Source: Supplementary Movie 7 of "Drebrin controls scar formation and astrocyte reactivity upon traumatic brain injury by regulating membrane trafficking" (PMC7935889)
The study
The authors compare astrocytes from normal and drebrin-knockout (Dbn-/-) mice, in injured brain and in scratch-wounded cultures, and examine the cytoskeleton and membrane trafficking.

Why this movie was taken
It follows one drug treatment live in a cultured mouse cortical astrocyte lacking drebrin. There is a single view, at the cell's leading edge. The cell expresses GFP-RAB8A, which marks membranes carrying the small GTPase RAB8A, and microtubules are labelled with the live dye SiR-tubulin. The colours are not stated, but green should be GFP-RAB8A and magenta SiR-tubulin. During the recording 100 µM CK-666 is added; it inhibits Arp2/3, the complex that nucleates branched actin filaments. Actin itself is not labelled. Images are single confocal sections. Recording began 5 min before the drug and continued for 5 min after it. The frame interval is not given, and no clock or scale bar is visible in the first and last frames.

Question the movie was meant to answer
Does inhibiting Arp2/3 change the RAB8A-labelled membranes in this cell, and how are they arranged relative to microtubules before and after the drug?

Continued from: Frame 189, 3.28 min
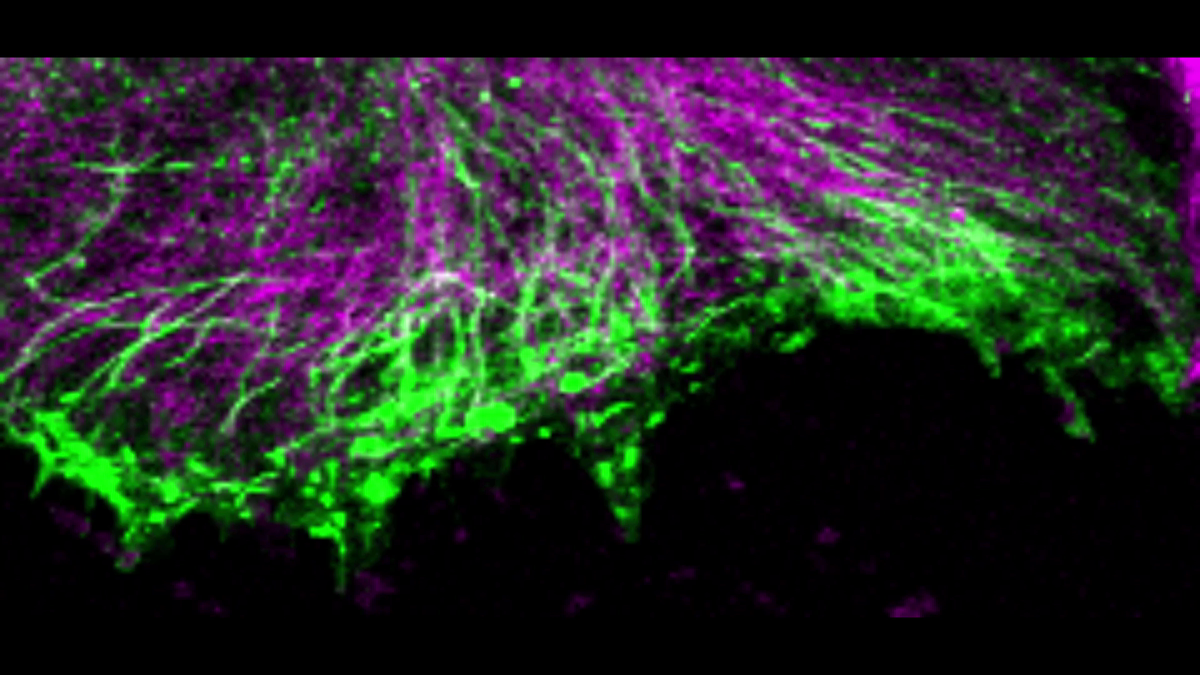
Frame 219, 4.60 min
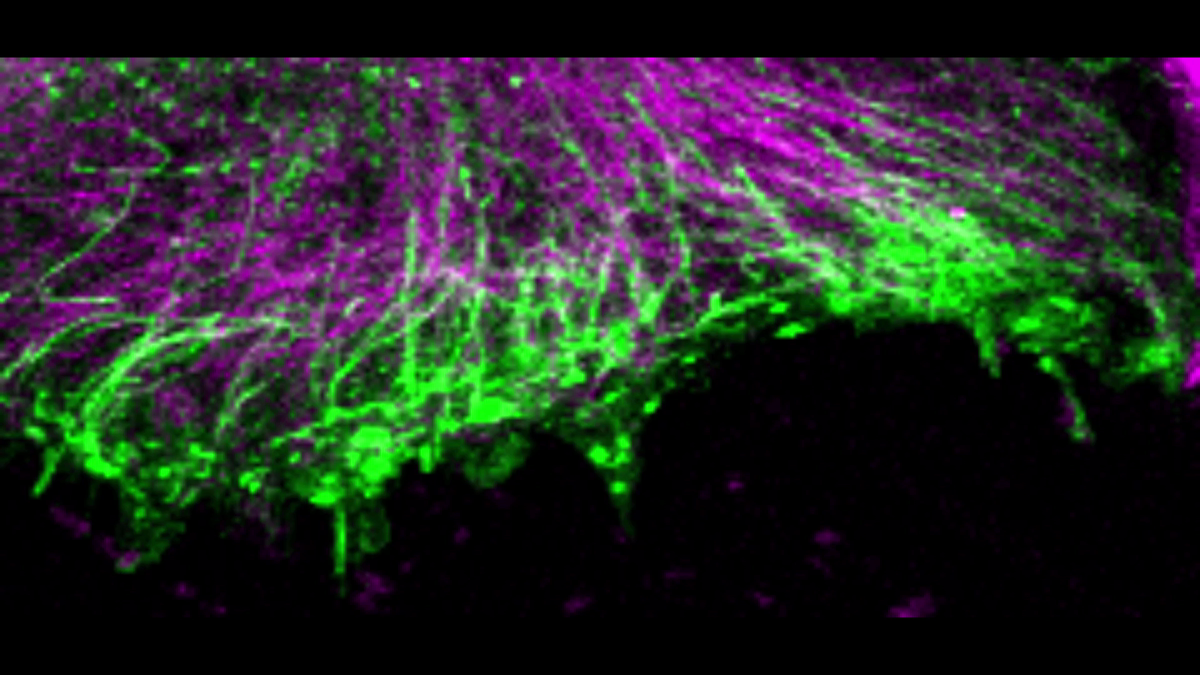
Nearly five minutes into CK-666, the astrocyte consolidates its far-flank RAB8A tubules into a thicker bundle. The two straight tubules first gather into a broad bundle rooted in the clump, which then bends into one bright arch following the microtubules. Meanwhile the clump shrinks and becomes patchy, so its membrane is probably feeding the tubules, though focus or movement along the margin could contribute. Bundling or fusion would look alike here.

In the mass, the arch over the gap fades while long upright tubules become clear among the microtubules. One rounded body toward the far flank enlarges and appears to gain a darker centre, perhaps through vesicle fusion, while another nearer the notch is lost. The looser cluster grows denser but still sends tubules inward, and a curved one persists near its far attachment.

The edge is no longer wholly inactive: faint RAB8A-positive bulges grow below the mass over about a minute. Arp2/3 inhibition increases both blebs and unstable pseudopods in epithelial cells (PMC4072770). Such steady growth does not settle between slow blebs and weak protrusion. The notch process keeps narrowing and the far flank retracting, so broad ruffling has not recovered.

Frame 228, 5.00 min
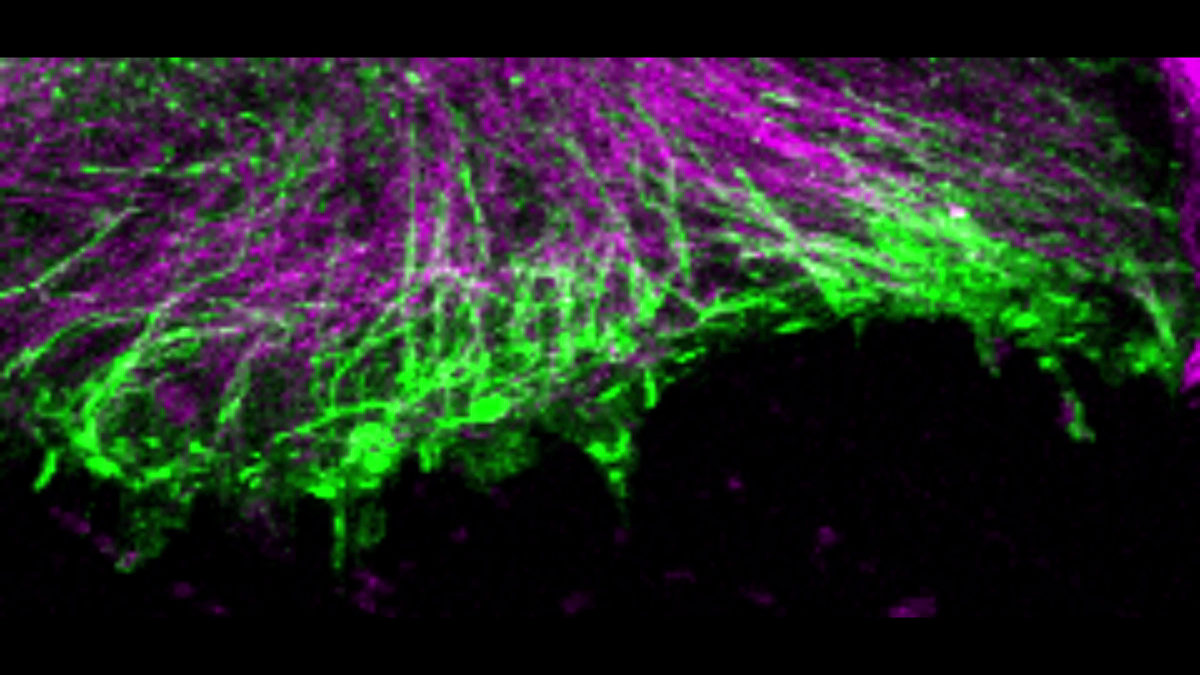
At the end of the recording, five minutes into CK-666, the astrocyte still holds RAB8A membrane in extensive tubules and keeps remodelling it. Within the mass, loose upright profiles give way to a lattice of parallel tubules with cross-links, by branching, fusion or overlap. Two tubules now run more continuously from it deep into the microtubule array, one where puncta had lain in line, and tubules by the looser cluster brighten and cross. At the far flank, the bundled arch thins while its base persists; deeper in, a sharply bent tubule is replaced by a nearly straight one, as motor-driven tension could produce. Tubule length in the array is no longer rising, so tubulation has probably reached a plateau of turnover.

Below the mass, one faint bulge broadens toward the notch process while another shrinks. Blebs remain possible, but the sheet-like spread makes weak protrusion hard to exclude.

In this drebrin-deficient cell, tubulation thus follows drug addition and lasts, consistent with branched actin restraining RAB8A membranes. Without a vehicle control or visible actin, the mechanism remains inferred.

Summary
In this drebrin-deficient astrocyte, RAB8A membranes crowd the outer rim of the microtubule array, just behind an edge probably moved by branched actin. From -5.00 to -0.46 min, the edge repeatedly extends, folds and retracts lamella, while a dense RAB8A mass stays in place over microtubules that reach its outer border. Deeper RAB8A is mostly in puncta, with a few short, short-lived tubules.

In the first image after CK-666 (0.64 min), long RAB8A tubules run from the mass into the microtubule array, and the folded lamella has gone. Tubules appear at the far flank by 1.78 min and fan clearly from the looser cluster by 2.62 min. Their length in the array rises until about 3 to 3.6 min, then levels or falls as they cross, shorten and regroup. Broad ruffling does not return and the far flank retracts, although faint bulges grow from about 3.3 min.

Branched actin probably confines these membranes or helps cut them. Without it, motors could draw them along microtubules, as on other endosomes (PMC8047104), but neither actin nor motors are visible.

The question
Yes for the change in this cell; only partly for its cause. At -5.00, -2.00 and -0.46 min the RAB8A membranes form a compact mass, marginal folds and puncta, with only occasional short tubules. The mass already overlies the microtubules, which thin but continue through it. By 0.64 min, and plainly at 2.22 and 5.00 min, long tubules extend deep into the array, following its direction better than chance. This supports microtubule guidance but does not show attachment or transport.

The steady baseline argues against spontaneous change. Other movies of the study agree, one cell each: an untreated drebrin-null astrocyte shows few tubules over 30 min (Movie 3); CK-666 or cytochalasin D tubulates others, while the formin inhibitor SMIFH2 does not (Movie 4). Arp2/3 remains the probable rather than proven cause, because there is no vehicle control, the moment of addition is cut, and diffuse RAB8A falls about threefold with a shift of view across it, which may include a focus change.

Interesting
First, RAB8A tubules keep persistent bases at the margin, yet individual tubules shorten, vanish or are replaced. Some scission may continue without Arp2/3 activity; I am moderately sure of the turnover, but not of scission. Faster volumetric imaging with a dynamin marker, or photoactivation of single tubules, would test it.

Second, microtubules just behind the mass run mainly toward the margin after CK-666, where they previously ran obliquely, and a few enter the notch process. Reduced retrograde actin flow could let them reorient, or the section may have moved to a differently ordered layer. Confidence in the cause is low; tracking EB3 and actin together in volumes would help.

Third, the mass stays put while the edge cycles, then disperses as tubules spread. It may be a membrane reservoir. Ruffles caught unclosed could also feed the tubules, as in macrophages (PMC8203412). I am confident of the dispersal, less of the transfer. Photoconverting RAB8A in the mass, with a surface-membrane label to separate folds from endosomes, would test this.

